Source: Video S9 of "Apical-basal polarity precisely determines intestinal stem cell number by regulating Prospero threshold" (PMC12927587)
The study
The authors use lineage tracing and live imaging of dissected pupal midguts to ask how apical-basal polarity proteins and the cell-fate determinant Prospero (Pros, a transcription factor) affect stem cell number.

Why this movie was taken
It belongs to a set following successive divisions in the pupal intestinal stem cell lineage after RNAi knockdown of the polarity kinase aPKC; this one should follow an enteroendocrine mother cell (EMC). Red is membrane tdTomato driven by esg-Gal4, marking lineage cells; green is Pros tagged with GFP at its own gene. Left panel: red and green merged; right panel: green only. Z-stacks of 8-12 µm (2 µm steps) were taken about every 60 s at 25°C; the printed clock runs from 0 to about 1 h 38 min. Scale bar 10 µm. The exact pupal age is not stated for this movie.

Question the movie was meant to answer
Where is Pros:GFP, and how bright is it, before, during and after this cell's division when aPKC is knocked down?

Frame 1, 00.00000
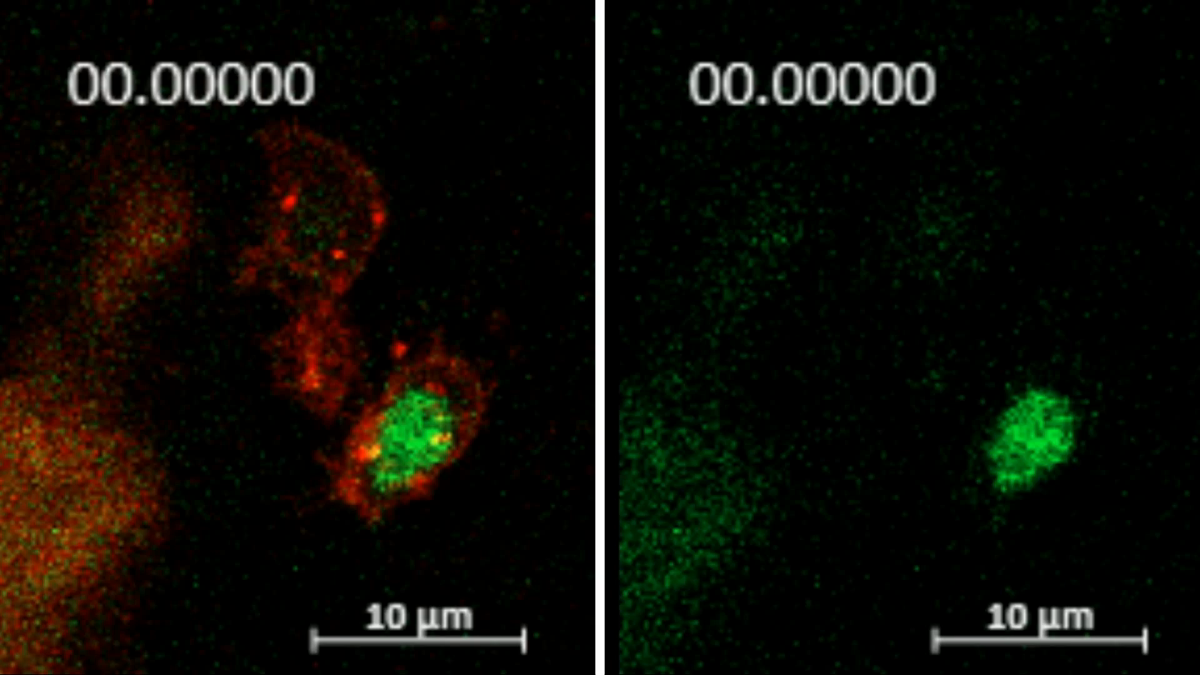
The cell being filmed belongs to the stem cell lineage that builds endocrine cells in the pupal fly midgut. In normal pupae, an intestinal stem cell divides to give another stem cell and an enteroendocrine mother cell (EMC). The EMC switches on Prospero and divides once more into two hormone-secreting enteroendocrine cells. Pros works in the nucleus, but it is released when the nuclear envelope breaks down. In neuroblasts, the adaptor Miranda then holds it at the basal cortex, and aPKC keeps that complex off the apical side. Knocking down aPKC therefore asks whether Pros still finds its normal place in mitosis and how the daughters share it.

At time zero the probable EMC is in interphase. Its Pros:GFP fills one compact nucleus about 4-5 µm long, with a sharp edge and little signal in the surrounding cytoplasm or at the tdTomato-marked membrane, so the envelope is most likely intact. The cell is still irregular, with small projections, and has not rounded for mitosis. The lineage-marked cell or cells beside it have almost no Pros, so they have not adopted the same endocrine state. The diffuse glow nearby appears in both channels and is probably autofluorescent gut material. The knockdown itself cannot be seen here.

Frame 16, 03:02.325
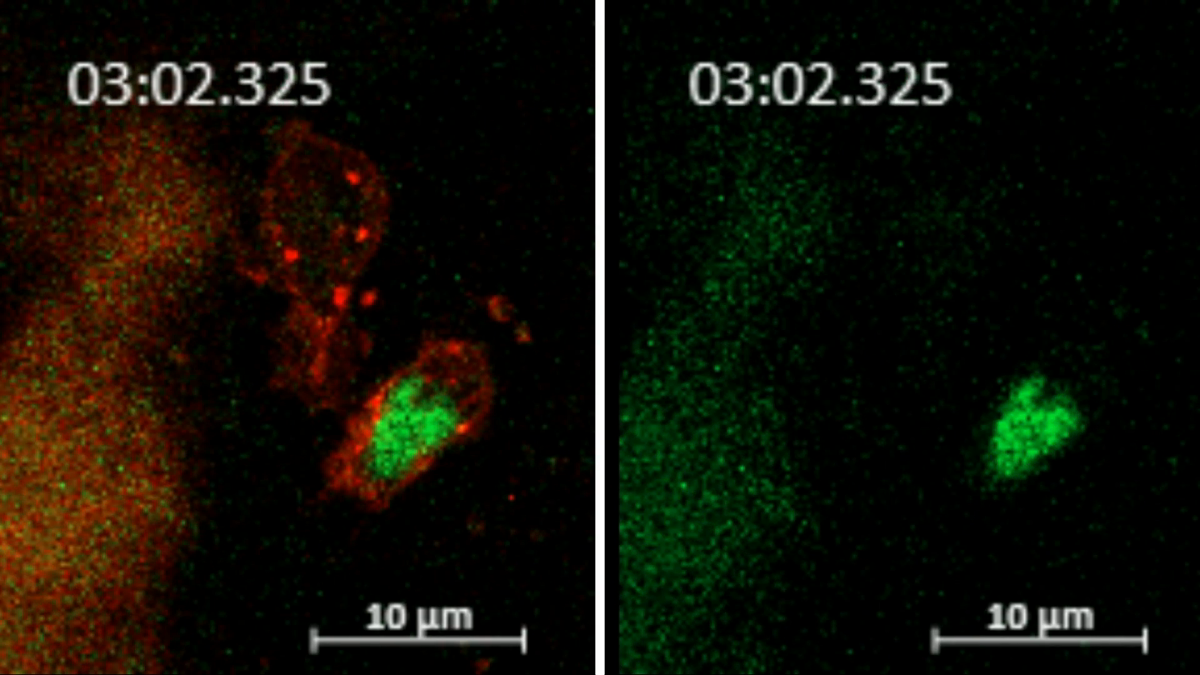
The probable EMC stays in interphase, or at most very early prophase, for these three minutes. Pros:GFP remains concentrated in one nucleus at about the same brightness, with no spill into the cytoplasm and no cortical crescent, so the nuclear envelope still appears to hold it. The cell also remains elongated rather than rounding up, although its outline has lost some of the small projections.

The nucleus keeps a fairly even outline for the first two minutes, then shows a notch on one side at the third. The envelope may be folding there, or a Pros-poor region such as the nucleolus may lie at the edge. A shift in focal plane could also produce it, so one time point does not establish the start of division.

The neighbouring lineage cells stay nearly Pros-negative. Their tdTomato-bright spots change position between time points, probably endosomes or other membrane vesicles being trafficked, which suggests that these cells are alive and active.

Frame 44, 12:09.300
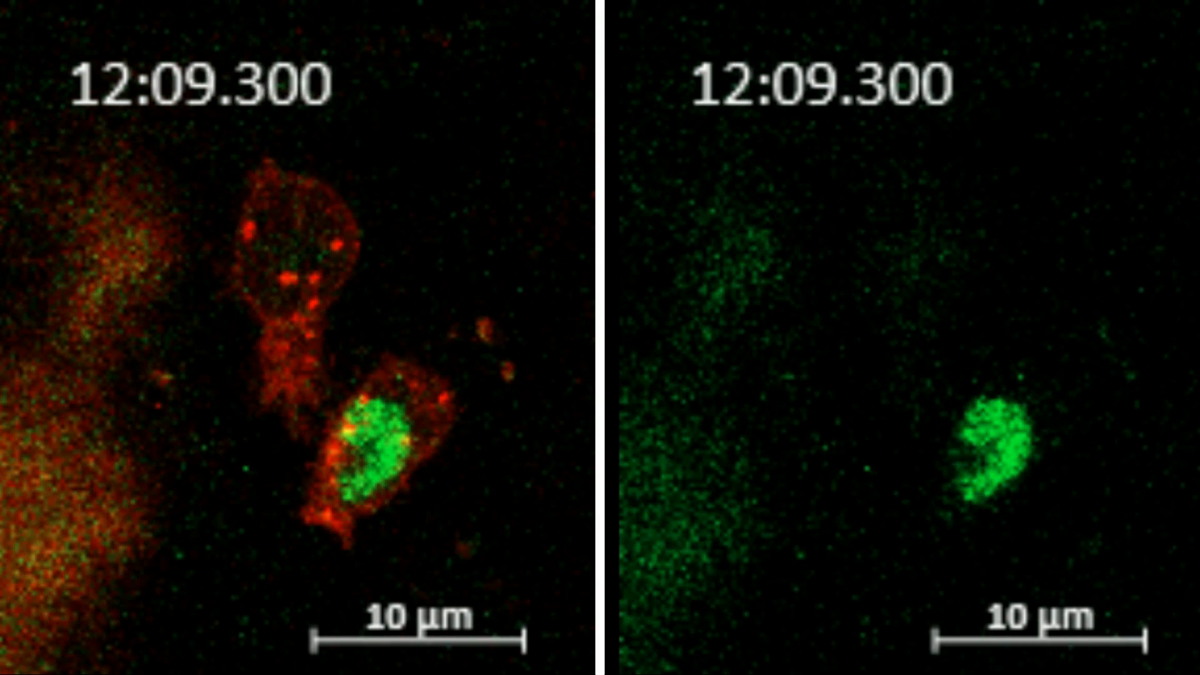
The probable EMC has still not entered visible mitosis after another nine minutes. Pros:GFP stays confined to one nucleus at similar brightness, with little in the cytoplasm, so the envelope probably remains a working barrier. The cell also stays elongated and extends a short, pointed process at one end by 12 minutes, the opposite of mitotic rounding.

The nucleus is deformable: its notch deepens around seven minutes, is shallower at nine to ten, then returns, making Pros look curved. That thick curve is most likely an indented nucleus rather than a cortical crescent. Its reversibility weakens the idea that the earlier notch marked prophase. Several tdTomato-positive vesicles lie along the indented side, so organelles or the cytoskeleton may be pressing there, though changing optical sections could contribute.

The neighbouring lineage cell stays nearly Pros-negative while its vesicles keep moving. Its rounded body now looks continuous with the tdTomato-rich region beside the EMC, which may therefore be its process rather than another cell.

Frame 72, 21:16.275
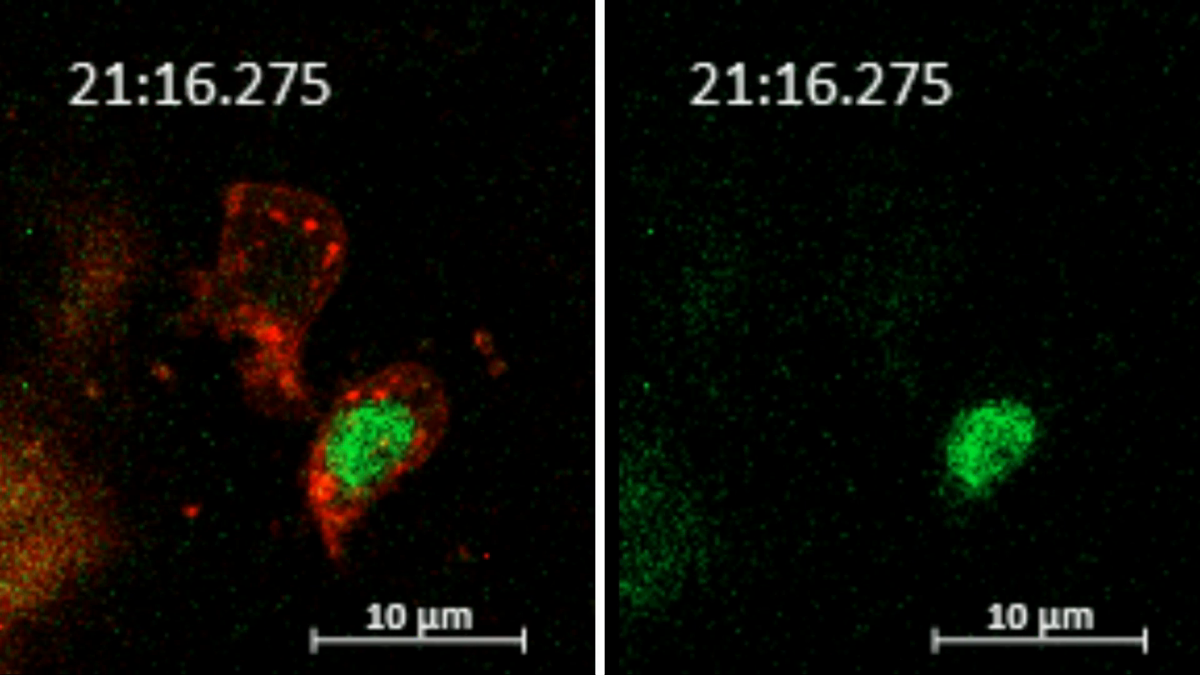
The probable EMC remains in interphase or, at most, early prophase. Pros:GFP still fills one nucleus, with no crescent at the membrane, and the cell tapers to a pointed tail instead of rounding. The nuclear indentation persists until about 17 minutes, faces the tail more directly at 18, and is largely gone by 19–20, leaving a fuller oval. The envelope has probably relaxed as nearby vesicles and cytoskeleton rearranged, or the optical section has changed.

Pros is a few percent dimmer per area at 21 minutes than while the nucleus was indented, but this is the same brightness as at time zero, the summed signal is unchanged and the cytoplasm around the nucleus gets no brighter. The protein is therefore not leaking; it is spread over a slightly fuller nuclear profile. The gut autofluorescence also dims by about half at 21 minutes, which points to a small focus change.

The Pros-poor neighbour is actively reshaping. Its process narrows at the neck and bends, ending close to the EMC by 21 minutes, while small protrusions form on its flank and vesicles redistribute. This probably reflects actin-driven exploration, although contact between the two cells cannot be resolved.

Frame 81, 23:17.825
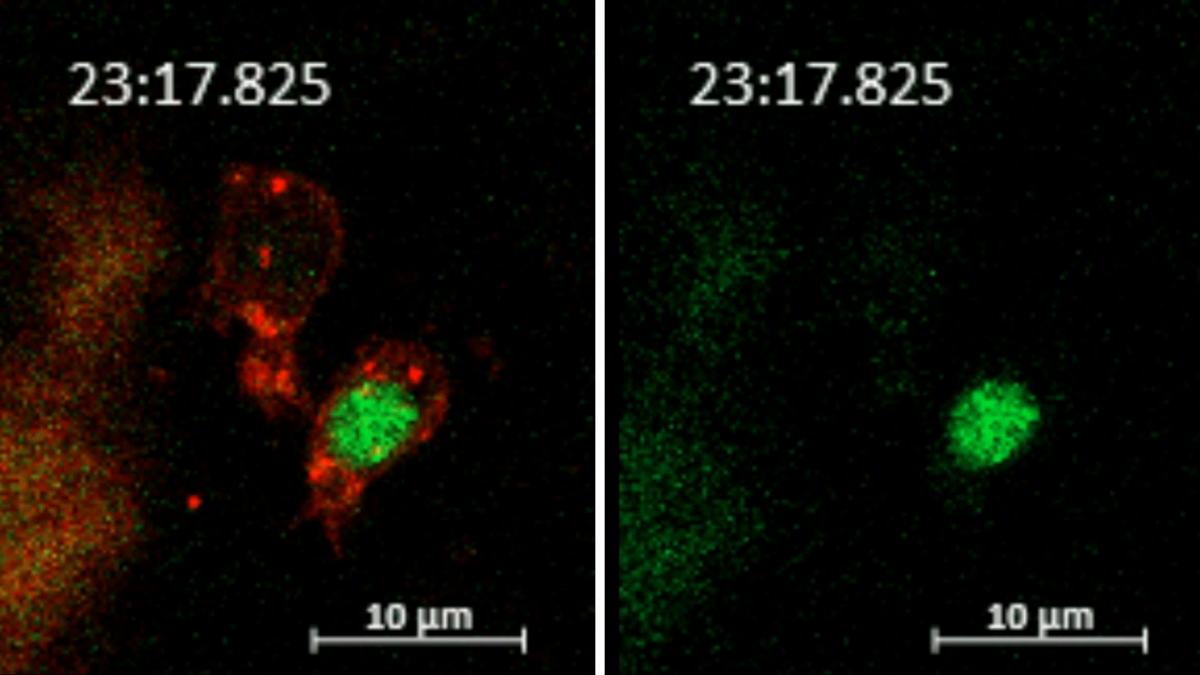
The probable EMC still holds Pros:GFP behind what looks like an intact nuclear envelope, and the nucleus has become rounder. It goes from an oval at 21 minutes, through a slightly angular shape at 22, to a nearly circular one at 23, with no indentation. Pros keeps the same brightness and sharp edge throughout. A smooth, round nucleus would fit relaxed cytoskeletal pressure or preparation for prophase. However, the nucleus has changed shape reversibly before, and the cell has not rounded: its tail persists, now fainter and splayed into fine points, perhaps remodelling or partly leaving the optical section.

The neighbour's process now ends in a tdTomato-rich bulb beyond a narrow neck, close to the EMC. Its vesicles have redistributed and its flank protrusion is fainter, consistent with continued membrane remodelling. It remains nearly Pros-negative, so the two cells' different states persist.

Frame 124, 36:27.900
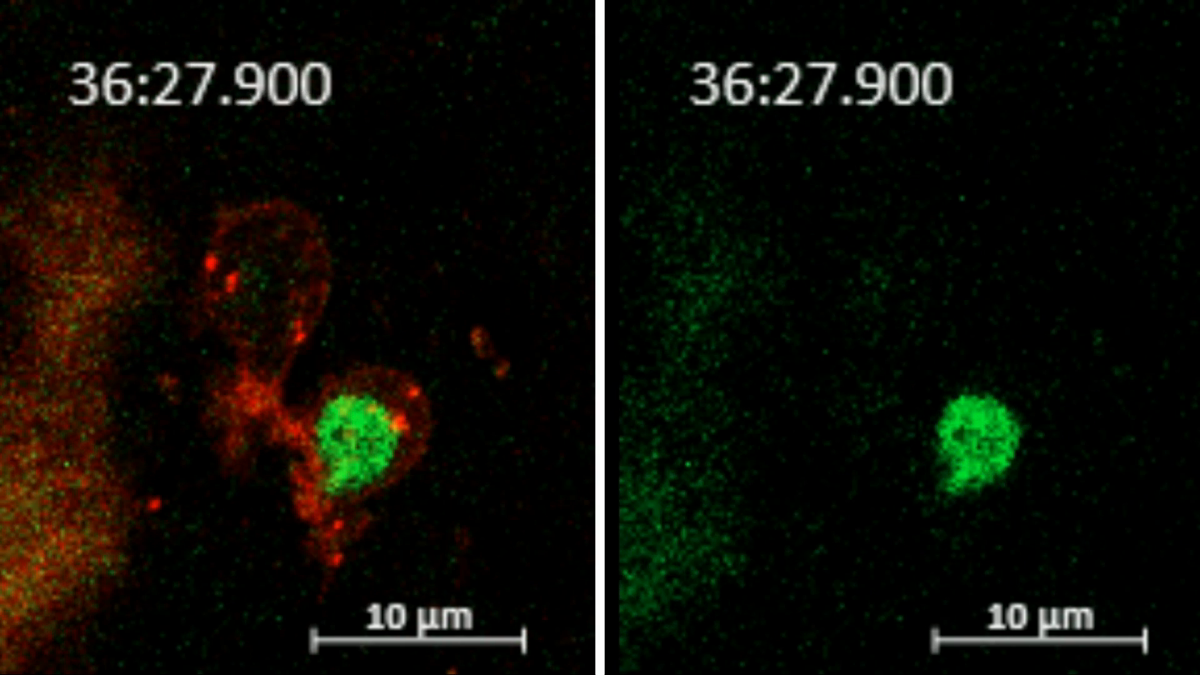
The probable EMC still shows no sign of entering mitosis after another 13 minutes. Pros:GFP stays in one nucleus at similar brightness, with no cytoplasmic release or cortical crescent, so the effect of aPKC knockdown on mitotic Pros remains untested. The rounder nucleus at 23 minutes was probably not the start of prophase: it becomes indented again at about 29 minutes, refills, and by 36 minutes points toward the cell's tail. Cytoskeletal forces probably deform it, though shifting optical sections could contribute. The cell body looks shorter and rounder by 36 minutes, but the tail persists, so this is not full mitotic rounding.

The clearer change is in the Pros-poor neighbour. Its process is a compact bulb until about 27 minutes, then a thin arm reaches toward the EMC at 28. By about 30 minutes the arm's tdTomato signal is continuous with the EMC's flank, several times brighter than the dim gap that lay between the cells before, and it stays so to 36 minutes while the neighbour's body tapers into the process. This suggests sustained, probably actin-driven contact, but touching, overlapping and joined membranes cannot be distinguished here.

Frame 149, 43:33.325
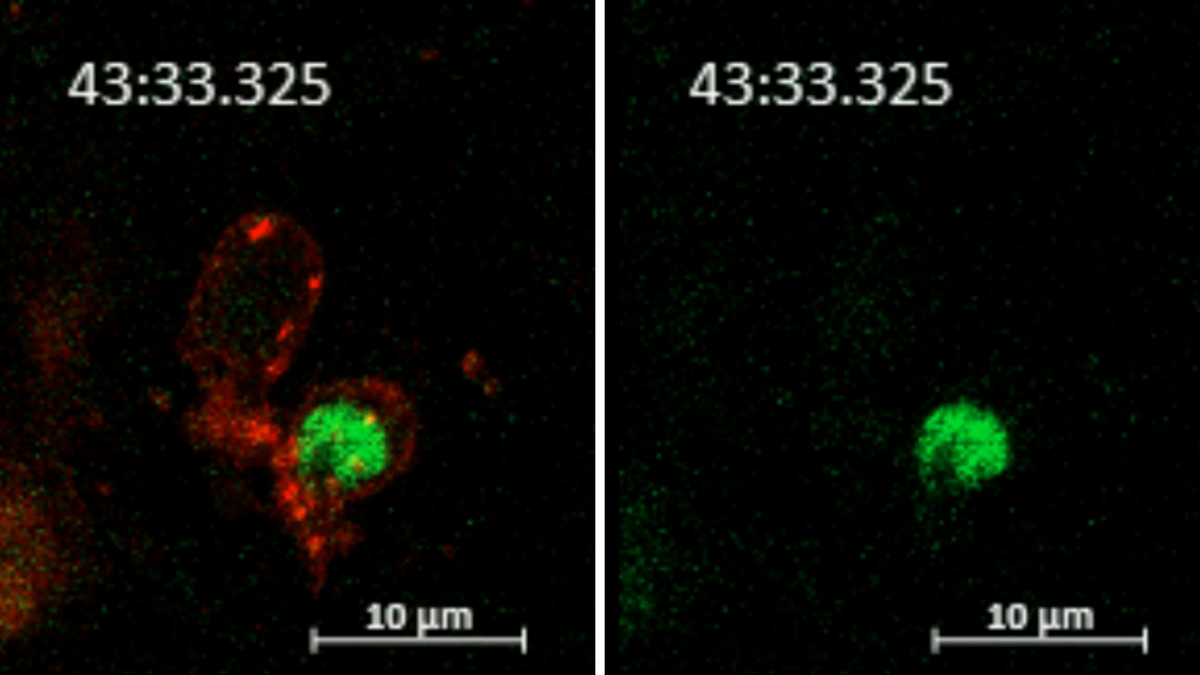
The probable EMC remains in interphase, with its nucleus still being deformed rather than disassembled. Pros:GFP leaves the tail-pointing shape by 38 minutes and becomes compact. At about 40 minutes a Pros-poor notch opens on the tail side; it is shallow at 41 and deeper again at 42–43, next to the tdTomato-rich base of the tail, where organelles or cytoskeleton may again be pressing. A faint haze of Pros borders the notch by 42–43 minutes. It is probably a thin or out-of-focus nuclear edge, since the main signal stays bright and no crescent forms. The tail looks blunt at 38 minutes, then tapers to a point again by 41, so the rounder body at 36 minutes did not lead into mitosis.

The Pros-poor neighbour lengthens into an oval, and its tdTomato-positive vesicles come to lie at its far end and along the flank nearest the EMC. Its process base spreads sideways while staying against the EMC, so the apparent contact has now lasted about 13 minutes. Whether it carries any signal cannot be told here.

In the last minute the whole tissue jumps by about 1 µm and the gut glow falls to roughly a quarter, so the view at 43 minutes is a slightly different section. The notch was already there before the jump.

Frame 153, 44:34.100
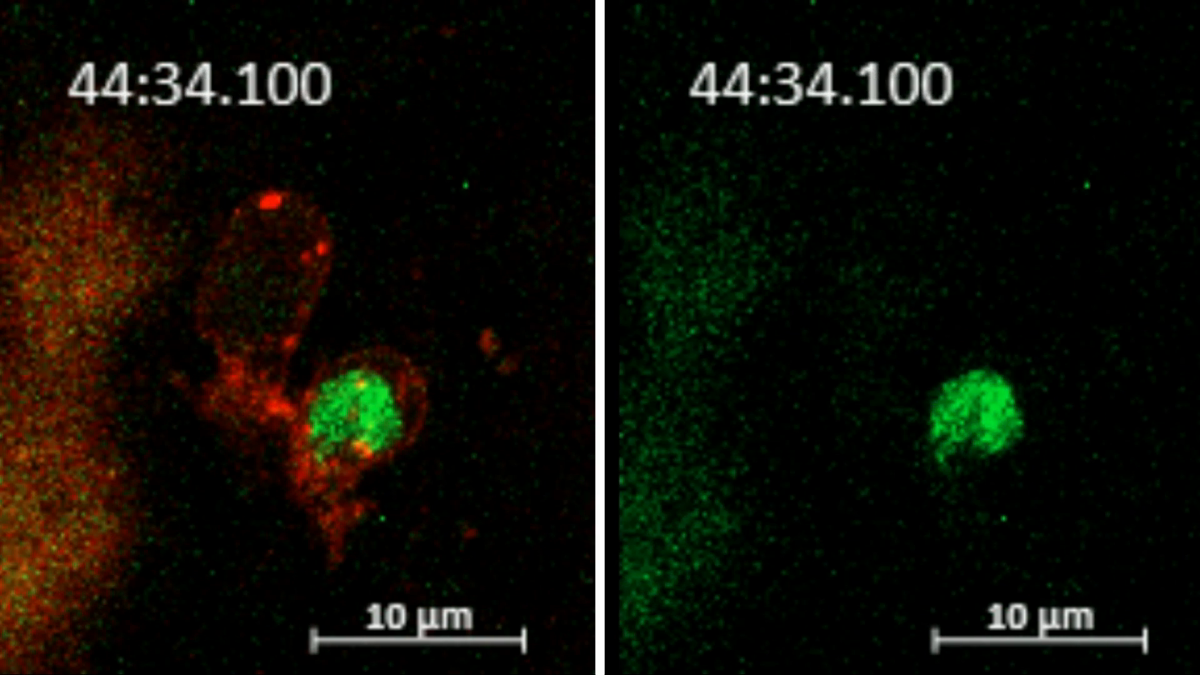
The probable EMC stays in interphase, and the main event in this minute is that the tissue moves as a whole. Both lineage cells and the small particles beside them shift by roughly 1.3–1.5 µm in the same direction. This mostly reverses the jump of the minute before, and the autofluorescent gut material, which had almost dropped out of view, returns to its usual extent. A brief twitch of the gut or stage, with a short change of focal plane, explains this better than migration by either cell.

Pros:GFP remains bright in one nucleus, without cytoplasmic release or a crescent. The tail-side notch is now narrower and the Pros signal patchier, with a dimmer cleft running inward. This could be a fold of the envelope or a Pros-poor region such as the nucleolus. Early chromatin condensation is possible, but one time point after a shift in the section cannot show it. The tail persists, with a more ragged end, so the cell has not rounded.

The neighbour's process still abuts the EMC, so their apparent contact survives the movement. The neighbour remains nearly Pros-negative.

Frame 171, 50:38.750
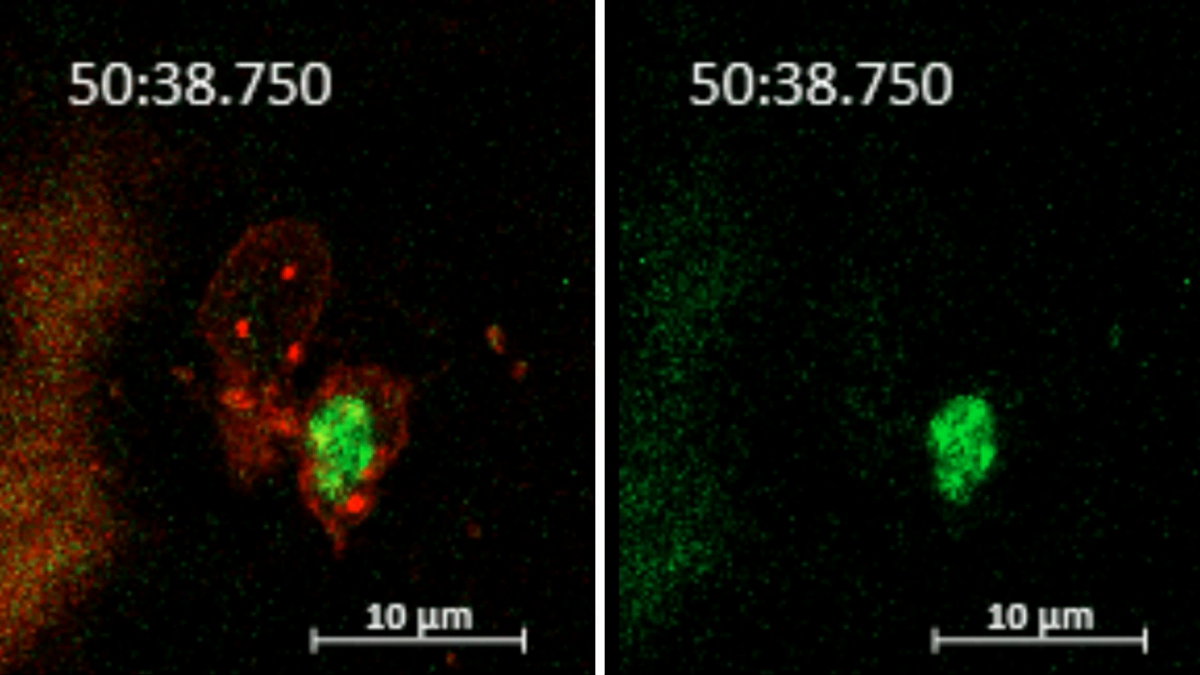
The probable EMC is still in interphase, and its nucleus keeps changing shape without disassembling. The Pros-poor notch lasts to about 46–47 minutes while the nucleus leans toward the tail; it becomes compact and round by 48, and by 50 is a narrow oval about 3 by 4.5 µm aligned with the tail. A tissue shift of about 1 µm comes just before this last shape, so a new optical section may contribute to it. The inward cleft I noted at 44 minutes is gone by 48, which weakens the suggestion of chromatin condensation and favours a fold or a different optical section. Pros:GFP stays bright and nuclear, with no crescent. A large tdTomato-positive vesicle settles at the tail's base, while the nucleus lies against the side facing the neighbour, leaving more cytoplasm opposite. The tail is shorter, but the cell remains pointed.

In the Pros-poor neighbour, vesicles move from the far end and flank into the interior by 48 minutes, probably by inward trafficking, although a focus shift could contribute. Its process stays against the EMC, and by 50 minutes a broad lobe beside that apparent contact is more evident, so the membrane there is probably still being remodelled.

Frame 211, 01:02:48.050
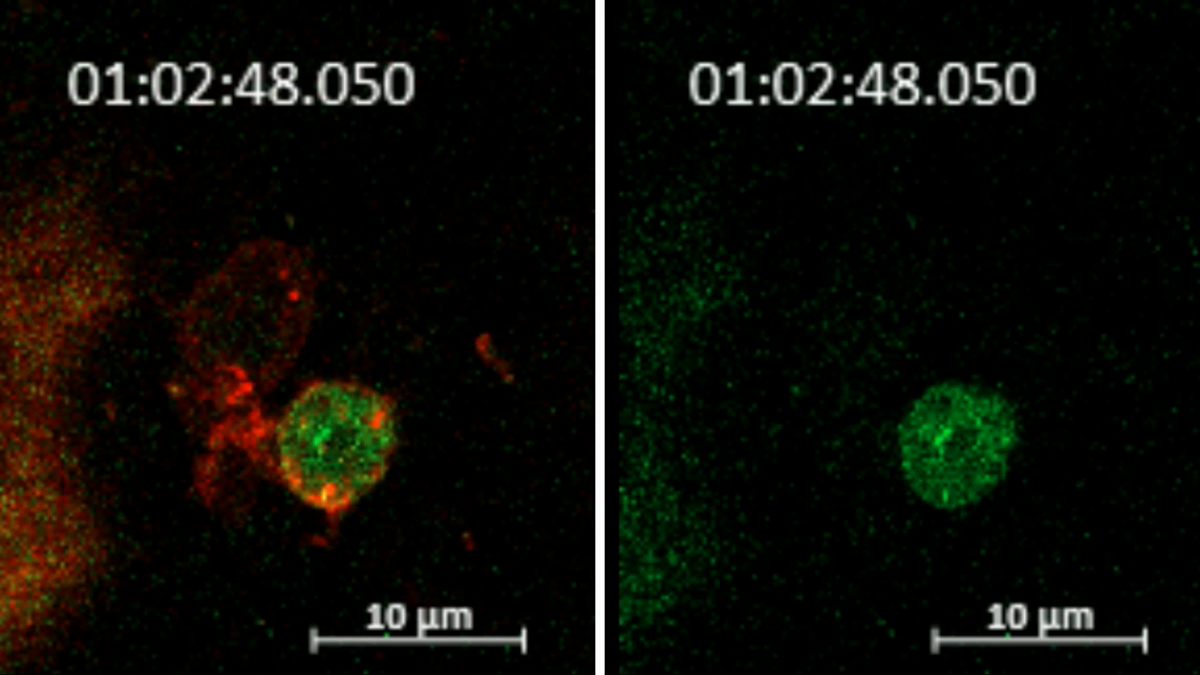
The EMC has entered mitosis. Its nuclear envelope breaks down between about 56:43 and 58:45, releasing Pros:GFP from the nucleus into the whole cell. Beforehand, the Pros signal becomes patchy, with a dim centre at 54 minutes, probably from condensing chromatin or a nucleolus, while the cell shortens and rounds. Pros then fills a sphere about 5.5 µm across at half its nuclear brightness. Its summed signal in the image stays within about 5% of the interphase value, so the dimming is mainly dilution into a larger volume, with no sign of large-scale loss.

Over the next four minutes the cell stays round, probably in prometaphase or metaphase. Pros remains mostly cytoplasmic. One small bright focus, at times two, persists near the centre beside a Pros-poor patch, perhaps on chromosomes or the spindle. The rim overlaps tdTomato in places, but no clear cortical crescent has formed; how aPKC loss affects any later enrichment is still open.

The tail shrinks to a thin remnant, like a retraction fibre. The Pros-poor neighbour keeps its tdTomato-rich process against the dividing cell, so their apparent contact outlasts the rounding.

